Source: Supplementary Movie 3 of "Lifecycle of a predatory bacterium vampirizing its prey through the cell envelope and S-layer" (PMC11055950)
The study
The authors use live microscopy and cryo-electron microscopy to follow the predatory bacterium Bdellovibrio exovorus, already described as living on the outside of its prey, together with the bacterium Caulobacter crescentus.

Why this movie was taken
It is one of the time-lapse recordings of single predators with prey. The prey is wild-type C. crescentus CB15N, which carries a surface protein layer (S-layer). Prey cells are larger, often crescent-shaped, and may bear a stalk, a thin extension of the cell envelope; predators are smaller and vibrioid. Prey were immobilised on a chitosan-coated coverslip in a microfluidics chamber at 28 °C and predators were flowed in; the paper takes mixing as time 0. Single panel, phase contrast (cells dark on grey), no fluorescent marker. The printed clock (hours and minutes) runs from 00h00m to 04h06m; 124 frames, so about 2 min per frame if evenly spaced. No scale bar is visible in the first and last frames.

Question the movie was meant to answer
Where on a prey cell can a predator be found, and what happens to predator and prey there over time?

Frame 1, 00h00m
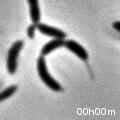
Two bacteria meet here: Caulobacter crescentus, the prey, and Bdellovibrio exovorus, a smaller predator that feeds from outside. In earlier work, the predator attaches to the prey's outer surface and consumes its cytoplasm without invading the periplasm [PMC11656739], grows as a filament and divides into progeny, leaving an emptied envelope. Caulobacter divides asymmetrically into a stalked cell and a swarmer cell, so its surface offers distinct sites: old poles, stalk, cell flanks and the new poles forming at the division plane. This prey also carries an S-layer, which any attaching predator must cope with. The recording asks which of these sites can hold a predator, and what follows there.

At the clock's zero, the prey bodies are dense in phase contrast, so their cytoplasm is still packed and none looks consumed. A chain of three bodies bears a long stalk at one outer pole and a short stalk-like tip at the other, with a pinch between each pair. Only one of two sisters inherits the stalked pole, so this is probably more than one cell; which pinch is a division plane and which is mere pole-to-pole contact cannot be told. A short, curved, slimmer body touching the junction of two other prey poles is the best candidate predator by size, but without a marker neither its identity nor true attachment is settled.

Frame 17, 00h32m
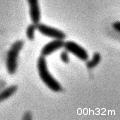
Between 00h04m and 00h06m two small bodies, probably *B. exovorus* predators, settle on or beside the stalked prey, one at the stalk and one near the pinched junction at its opposite end. The comma-shaped one matches the earlier candidate in size and curvature. Between about 10 and 16 minutes it swings so that one end lies on the stalk, separated from the cell body by a bright gap, and the other points away; it then holds that pose, as expected of a cell anchored by one pole. The oval body stays near the junction throughout and may be a tilted, foreshortened vibrioid; a narrow gap leaves its contact unproven.

Staying put suggests binding to prey, though the chitosan surface could also hold them. In other work, *Caulobacter* stalks contain no cytoplasm [PMC6373972], so stalk contact need not give access to food. The prey chain remains dense and the newcomers do not clearly lengthen, so feeding is not yet evident there. Two other prey are already slightly paler by 00h32m: the one at the lower left, beside a faint, out-of-focus body present from the start, and the isolated crescent, at one end only. Early loss of cytoplasm would do this, but tilt of one end is also possible.

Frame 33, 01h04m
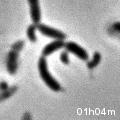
Uptake from prey is probably under way, but most visibly away from the two predators followed so far. At the lower left, the prey keeps paling and becomes uneven, while the faint body beside it sharpens after about 42 minutes into a compact, dense form. That pairing fits an upright predator, seen end-on, drawing out cytoplasm, because phase density falls when a cell loses dry mass. Since the prey was already paling before the body sharpened, the sharpening is more likely its settling into focus than its arrival.

The separate crescent-shaped prey continues to fade from the end that dimmed first, and from about 42 minutes a step separates this paler end from a denser remainder, which now dims slowly too. No predator can be resolved on it, so an overlying predator, partial emptying of a constricting cell and tilt out of focus all remain possible. The short curved body at the upper junction lengthens slightly, suggesting early growth.

The stalk-associated predator holds its position with little growth. The oval body also stays put but lengthens by roughly a tenth or slightly more, which could be early growth or a tilting cell lying down. The stalked prey stays dense, although the densest cells here are too dark for a small loss to show.

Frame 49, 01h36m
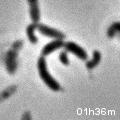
The predator at the upper junction now looks like the clearest case of feeding. The two prey cells meeting there, the upright one and the oblique one, dim a little around the first hour and then turn steadily paler, most clearly from about 01h15m, while the short curved body at their poles lengthens into a hook. Prey losing dry mass while an attached cell grows fits cytoplasm being converted into a predator filament outside the prey. The middle prey of the neighbouring chain stays dense, so a general focus change is unlikely. How one predator might drain both cells is unclear: they may be unseparated sisters, or a second predator may be hidden.

At the lower left, the compact body shifts at 01h22m to 01h24m, looks longer at 01h28m and is gone by 01h30m, leaving a pale prey with one dense spot, perhaps condensed remnants. The prey stops fading at about the moment it leaves, which ties the loss to that body. No division was resolved.

The isolated crescent prey pales further, still without a resolved predator. Both other predators are now growing slowly, the stalk-associated one and the oval one each longer by roughly a sixth over this interval. Their prey remain dense, apart from a slight dimming of the stalked pole.

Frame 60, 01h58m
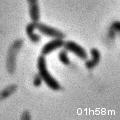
The isolated crescent prey is now revealed as an emptied envelope, and predator cells probably left it in two steps. Its dense part persists through 01h50m; by 01h52m the half nearer mid-cell is gone, and the rest, at one pole, disappears between 01h56m and 01h58m, leaving a pale cell that keeps its curved outline. Two abrupt losses after slow fading fit a predator that lay over the prey, divided and released its daughters one after the other; leakage in two bursts is a weaker alternative. The step seen along this cell was then probably the edge of the predator.

At 01h58m, as the last dense part vanishes, a small body newly touches the flank of the lower prey in the dense chain. It could be the daughter just released, but its path was not captured, and lasting attachment is untested.

The predator at the upper junction curls further beside its pale prey, consistent with continued growth. The stalk-associated predator also bends into a longer hook, about a third longer than in its first half-hour, while the stalked pole of its prey pales visibly. It is still separated from that pole by a bright gap crossed only by the stalk, so it is growing while touching, as far as can be resolved, only the stalk. The oval body keeps lengthening slowly, so it too could be feeding on this prey.

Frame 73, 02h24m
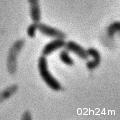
The predator at the upper junction divides outside its prey and releases a daughter. Its filament remains a full hook through 02h20m, with a narrowing before its free end. At 02h22m the outer part swings out of the hook, hinged at that narrow waist, and by 02h24m it is gone, leaving a short, dense body still at the prey poles. Hinging at a waist and then loss of one piece is what fission into two would give; the final cut itself fell between frames, and upward tilt of the free end is now a weaker alternative. The two prey cells there stay pale, consistent with largely spent cytoplasm.

The stalked end cell of the chain keeps paling, now through its mid-body as well as its stalked pole, while the middle and lower prey stay dense. The stalk-associated predator curls almost into a ring, and only at about 02h22m does its free end reach this prey's pole; most of its lengthening and much of the pole's paling came before that contact. The oval body on the prey's other side lengthens slightly. Either or both may be feeding; contact alone does not settle which.

The small body on the lower prey's flank separates by 02h02m and is gone by 02h06m, so that contact was transient and the prey stays dense.

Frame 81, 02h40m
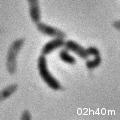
The predator at the upper junction has finished with its prey: the short body left there at 02h24m is gone by 02h26m, baring the prey poles. Sequential release of two daughters, the outer one first and the attached one within about two minutes, fits best. The two prey keep their outlines and some dense central material and had nearly stopped fading before the predator left, so it probably departed once usable cytoplasm ran low.

The ring-shaped predator still bridges the end prey's pole and the stalk region. By 02h40m a slight notch appears midway along its outer curve, possibly early septation, though a kink would look alike. Its prey remains paler toward the ring than at the far pole, which is compatible with uptake at that end. The oval body lengthens slightly and pivots, so it may be growing too.

At the edge of view, another predator probably completes the same sequence. A long curved body is intact at 02h28m, its inner part blurs and is lost by 02h32m, a compact dense piece remains at 02h34m, and by 02h36m only a pale stub of a cell is left and stays that way. Stepwise loss ending in a pale, probably spent prey favours fission and release over a mere change of focus, although most of this pair lies out of view.

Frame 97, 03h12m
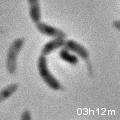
The stalk-associated predator completes its growth, divides and leaves its prey one daughter at a time. The notch seen at 02h40m deepens until, by 02h56m, the ring looks like two arcs of similar length. At 02h58m the outer arc, the one that had reached the prey's pole, is gone, while the other remains with one end on the stalk, clear of the cell body. At 03h00m this last daughter is foreshortened and sits over the stalk, nearly halfway along it, and by 03h02m it has left. The stalk itself was therefore the lasting anchor, and contact with the pole was late and dispensable. The prey keeps its outline and its bared stalk, but its body is paler, especially toward the stalked pole. How cytoplasm would reach a mouth on the stalk is not shown, and the oval predator could account for part of the loss.

The oval body is convincingly a growing predator, about twice as long by 02h54m as at 00h30m, and by 03h12m it shows a slight waist, perhaps early septation. Meanwhile the middle and lower prey of the chain turn paler together from about 02h40m, while the predator beside them stays dense, so defocus is unlikely. It may draw on the middle prey through the junction; why the lower prey fades too is unclear, since no predator is resolved on it. Incompletely separated sisters sharing cytoplasm is one possibility.

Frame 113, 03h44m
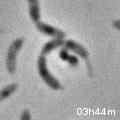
The predator at the junction has moved from growth into division. Its slight waist at 03h12m deepens steadily at mid-cell, and by 03h44m two lobes of similar size are joined only by a narrow bridge. This confirms the septation suspected earlier, and one constriction halfway along points to binary fission into two daughters. Overall length changes little, so resources are probably going into septum and envelope synthesis. Separation is not yet visible. The lobe nearer the prey stays at the junction with faint density between them, supporting attachment there by one pole, although blur could bridge a small gap.

The middle and lower prey pale a little further. The stalked prey also fades toward its stalked pole, keeping a denser end near the junction, even though its stalk-associated predator has gone. Leakage through a damaged envelope is possible, as is uptake by the dividing predator, whose actual host among these touching cells remains uncertain. Prey emptied earlier keep their outlines.

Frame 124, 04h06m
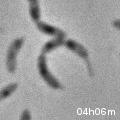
The predator at the junction completes its cycle by releasing two daughters in sequence. The narrow bridge persists at 03h48m; at 03h50m the outer lobe is gone and a single compact cell still stands at the junction, linked to it by faint density; by 03h52m that cell has left too. Separation therefore came before departure of the attached daughter, which excludes the pair leaving still joined. With septation followed from start to near-finish outside the prey, this is the movie's strongest case of external binary fission.

The prey keep their outlines and dense patches, probably condensed residual cytoplasm, and fade little further over the next 14 minutes. Their fading had already nearly levelled off while the lobes were still joined, so the predator may have stopped feeding before it divided, or usable contents had run out. This argues against steady leakage, though leakage that had run its course would look alike. The departing predator exposes no obvious wound, but a small opening would be unresolved here.

At 03h56m a dense body lies against the pale prey at the lower left and is gone by 03h58m. It may be a swimming predator, perhaps a daughter, but its origin is unknown, and so brief a visit shows no stable attachment to this spent cell.

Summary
*B. exovorus* appears to turn prey cytoplasm into predator filament while remaining outside the cell. In this movie, attached predators lengthen as nearby prey lose phase density, then constrict and release daughters one by one. One candidate is already at the upper junction at 00h00m. It forms a hook as two prey fade, clearly from about 01h15m; its outer half swings out on a narrow waist at 02h22m and is gone by 02h24m, and the attached half leaves by 02h26m. Two more arrive between 00h04m and 00h06m. The stalk-associated one curls into a ring, notches at 02h40m, loses its outer daughter by 02h58m and its stalk-held daughter by 03h02m. The oval one roughly doubles in length between 00h30m and 02h54m, shows a waist at 03h12m, and loses its outer daughter by 03h50m and the attached one by 03h52m. The isolated crescent prey fades from one end within the first half-hour, and dense bodies over it disappear in two steps, at 01h52m and 01h58m. Emptied prey keep their outlines and do not round up, unlike the prey rounding by secreted wall enzymes known from periplasmic *Bdellovibrio* predation [PMC3276566].

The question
Predators stay for hours at touching prey poles (01h04m, 02h24m), on a stalk (00h16m to 03h00m), and probably along the body of the isolated crescent prey. The stalk case is the clearest answer: one end of the predator lies on the stalk, with a bright gap to the cell body, while it grows by about a third by 02h00m. It touches the prey's pole only at about 02h22m, and its last daughter still sits on the stalk at 03h00m. So a stalk can hold a predator through growth and division. Contacts on one flank and on a spent cell lasted only minutes. At the lasting sites predators grew, and nearby prey paled without losing their outlines (04h06m). Where predators divided, the outer daughter left first and the attached one within about two to six minutes. Which prey fed which predator stays partly unresolved, most of all for the stalked prey, which had the oval predator at its other end. One small field cannot show a site preference or any effect of the S-layer.

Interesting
First, the predator grew from the stalk, yet in other work the stalk contains no cytoplasm and protein crossbands separate its envelope from the cell body [PMC6373972]. Either nutrients still pass along it, or the predator reaches the body by a route not resolved here. Confidence is high in the attachment, low in the feeding route, since this prey went on fading after the stalk predator had left. A stalk predator on a prey with no second predator, and cryo-tomography of the contact, could decide.

Second, touching prey faded with fewer resolved predators than fading cells. The middle and lower prey paled together from about 02h40m, long after the stalked end cell began, so those two may share cytoplasm as unseparated sisters while the end cell is separate. Hidden predators are the alternative. Confidence is moderate in the timing, low in the cause. Labelled predators, with photobleaching of cytoplasmic GFP in paired prey, would distinguish these.

Third, dense patches persist in spent prey through 04h06m, and fading nearly levels off while the last predator's lobes are still joined. Patches may be condensed nucleoid or undigested cytoplasm, suggesting that feeding ends before complete consumption. Confidence is high that the patches persist, low about their content. DNA and ribosome markers in the prey would identify them, and quantitative phase imaging would measure the mass left behind.

